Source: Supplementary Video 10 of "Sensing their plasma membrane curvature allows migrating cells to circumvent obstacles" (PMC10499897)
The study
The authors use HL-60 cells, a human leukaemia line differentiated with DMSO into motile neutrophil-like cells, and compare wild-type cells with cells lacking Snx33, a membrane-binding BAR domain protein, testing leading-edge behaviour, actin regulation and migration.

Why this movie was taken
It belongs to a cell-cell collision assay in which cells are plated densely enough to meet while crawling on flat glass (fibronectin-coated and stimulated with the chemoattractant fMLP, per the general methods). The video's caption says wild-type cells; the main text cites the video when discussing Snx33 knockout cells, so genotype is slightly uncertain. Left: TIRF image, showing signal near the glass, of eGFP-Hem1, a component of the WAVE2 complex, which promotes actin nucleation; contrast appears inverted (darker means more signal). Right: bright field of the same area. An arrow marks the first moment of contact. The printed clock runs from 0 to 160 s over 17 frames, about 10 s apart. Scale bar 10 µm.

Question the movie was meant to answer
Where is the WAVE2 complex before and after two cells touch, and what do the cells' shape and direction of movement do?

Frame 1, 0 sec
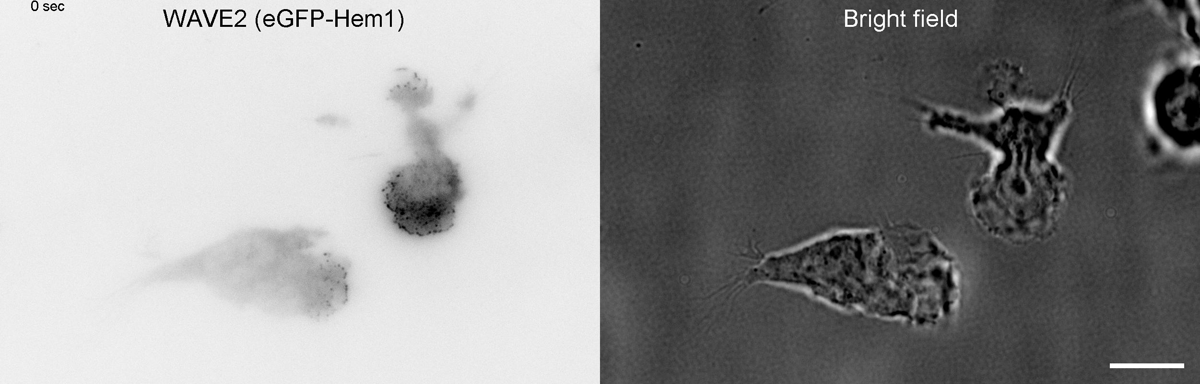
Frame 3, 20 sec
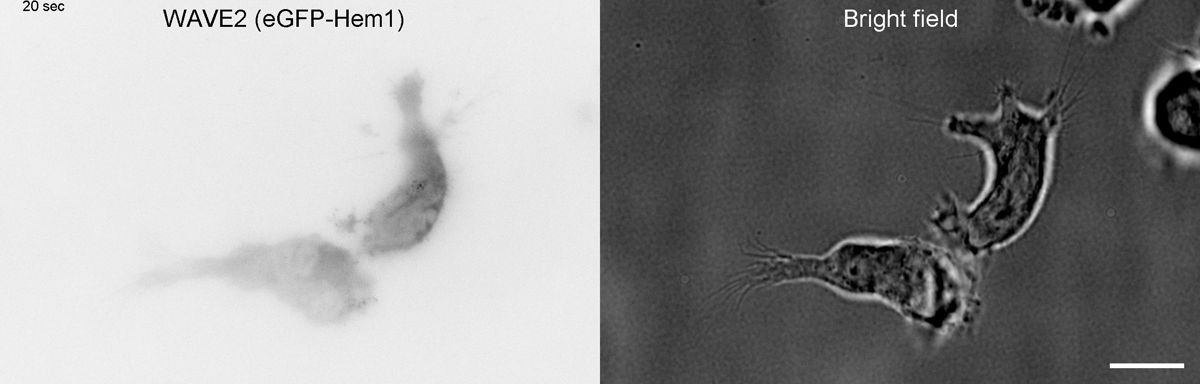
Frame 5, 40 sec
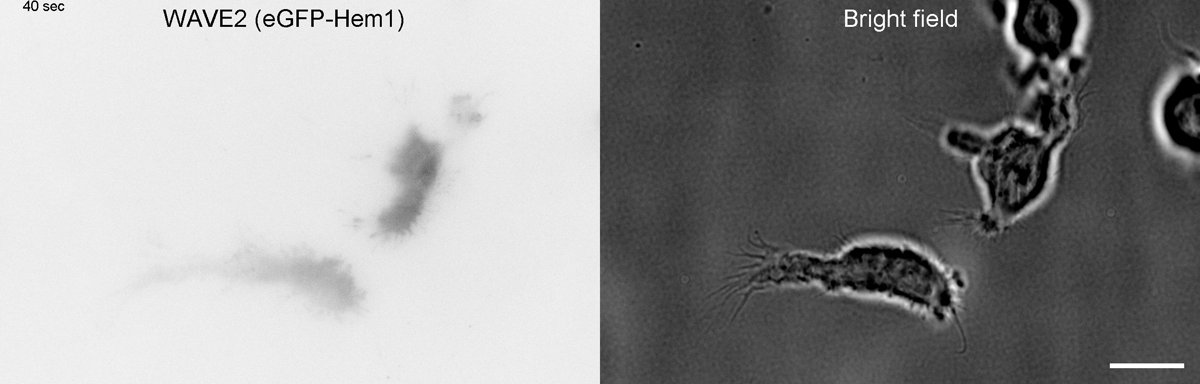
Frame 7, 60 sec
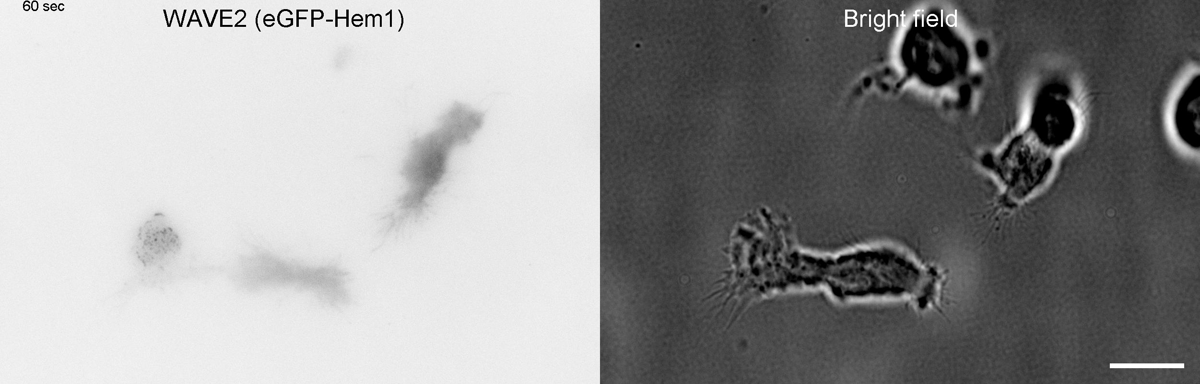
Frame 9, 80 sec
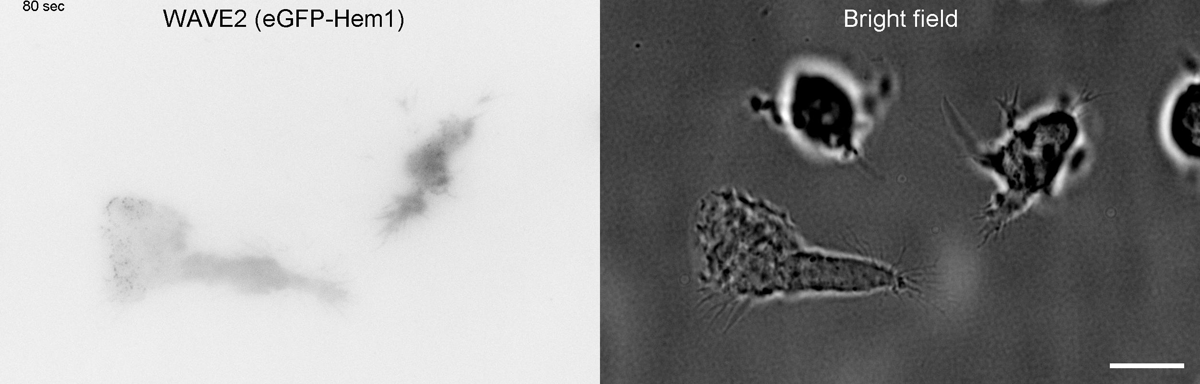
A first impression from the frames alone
WAVE2 loss after contact is cell-wide, including a remote secondary front. Seen: the far-end protrusion has a punctate rim at 0 s, fewer puncta at 10 s, none clear at 20 s, and is withdrawn by 30 s, in step with loss at the touching edge. Simple competition predicts that the remote front should gain when the main one is blocked, but it also shuts down. Only a dim patch on another process appears at 30-50 s, and a strong front waits until 120 s. Inference: contact may trigger a fast global inhibitory state (tension spike, RhoA/myosin burst or Rac shutdown) before redistribution becomes possible. Caveat: remote thinning had begun by 10 s, so it may have been failing independently.

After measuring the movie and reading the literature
Far-end front fades as two cells touch
In the one crawling neutrophil-like cell here with a second front at its far end, that front loses its actin-promoting WAVE2 spots while the cell meets a neighbour, but most of the loss is already there in the first touching frame, when the touching edge is still full, so whether the touch caused it cannot be told.

The tests that would show cause could not be run: imaging at 1 s, two-front cells without contact, and tension or GTPase reporters. The timing below comes from one second front in one cell.

Neutrophil-like cells crawl by assembling WAVE2 in puncta at the leading edge. The upper cell begins with a strong front facing its neighbour and a small front at its far end. The first reader proposed that touching shuts WAVE2 down throughout the cell.

The far-end loss is seen. Puncta fall from eight to five to none over 0, 10 and 20 s, a decline robust to filter choice. Bleaching and defocus are unlikely for the first step. Both colliding cells become WAVE2-poor, and the lower one has no puncta at 30-40 s before a new front appears at its former rear.

The timing does not support contact as the cause. The cells are apart at 0 s and touching at 10 s. At 10 s the remote front is at 0.36 of its start and its spots are dimmer, while the spots nearest the contact are as bright as before and slightly denser per area. This direction in summed contrast held across all contact points, radii and filters tried. Against my reading, the remote front declined at the same rate as the whole lamella (0.36 against 0.40), so it leads only the touching part, in one frame, and contact may have begun up to 10 s earlier.

Other evidence is mixed. A faint rim appears on another process by 30 s, but stricter filters lose it. A lone wild-type cell loses up to 70% of its puncta contrast in 20 s without contact, less than the complete loss here. Of two later touches by rounded cells, one was followed by collapse of the front, and in the other the front held for about 10 s and then weakened.

I favour a minor front fading while the main lamella swung to its neighbour, with contact then clearing the touching lamella (about 0.45). A whole-cell inhibitory pulse remains possible (about 0.25), as does stretch (about 0.2).

The source reports WAVE2 leaving the contact and relocating; Figs 3 and 4 show no remote front, and its supplementary figures were unavailable. The nearest published result is weakening of both fronts at an obstacle, followed by long-range tension inhibition of Hem-1. What remains new is a one-cell timing, to be repeated at 1 s.

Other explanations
1. Contact triggers a fast whole-cell inhibitory state: about 0.25. For: 2 of 2 colliding cells became WAVE2-poor, free edges included; remote and whole-lamella ratios match; remote loss exceeds the lone-cell control; 1 of 2 later touches was followed by front loss. Against: the touching part was still full when the remote front had dimmed (1 of 1); a faint remote rim at 30 s; 1 of 2 later touched fronts held for about 10 s. Not refuted; no reporter.
2. Stretching or retraction weakens both fronts: about 0.2. For: published for obstacle-split fronts; the footprint shrinks from 10 to 50 s (17,161 to 9,976 px). Against: the footprint had not shrunk at 10 s; tension not measured.
3. Lift-off, focus or bleaching: about 0.05. Lift-off may add to the loss after 20 s; diffuse signal at the far end rose at 10 s (35.4 to 39.5).
Remaining 0.05: none of these.

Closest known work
Nearest: PMC10150694 (opened in passages). HL-60 fronts split by an obstacle: Cdc42 activity declines gradually at both fronts, more so with stretching, and a retracting front is refractory. Same: two fronts weaken around an obstacle. Differs: channel not cell, Cdc42 not WAVE2, slower. 
PMC10499897 (source, opened): WAVE2 lost at contact and relocated; no remote-front timing found.
PMC4900667 (opened in passages): tension as long-range inhibitor via PLD2/mTORC2; Hem-1 leaves the membrane on osmotic shock; no collision in the passages read.
PMC4398973 (opened in passages): colliding fly haemocytes retract lamellae synchronously with raised tension; no WAVE2 in the passages read.
PMC10553818 (opened in passages): local negative feedback on Rac, contact-independent front turnover.
PMC13279283 and PMC8185649: abstracts only.
Left as new: only the one-cell timing of WAVE2 at a remote front during a cell-cell touch.

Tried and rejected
Difference-of-Gaussian counts were replaced as the main measure because edges and ridges inflate them. My first near-contact region left out the touching tip and was not corrected for area; redone in a check, it weakened two statements: the touching edge is not at zero at 20 s, and the near-contact rise is mostly area. My first claim that the late front persists after touching a rounded cell was narrowed after a wider region showed a fall at 160 s. "The remote front leads" was narrowed because its rate equals that of the whole lamella. Videos 6 and 7 are imperfect controls (5 s frames, other display scale, no second front); the other movies were not opened, since their descriptions show no Hem1 collision.

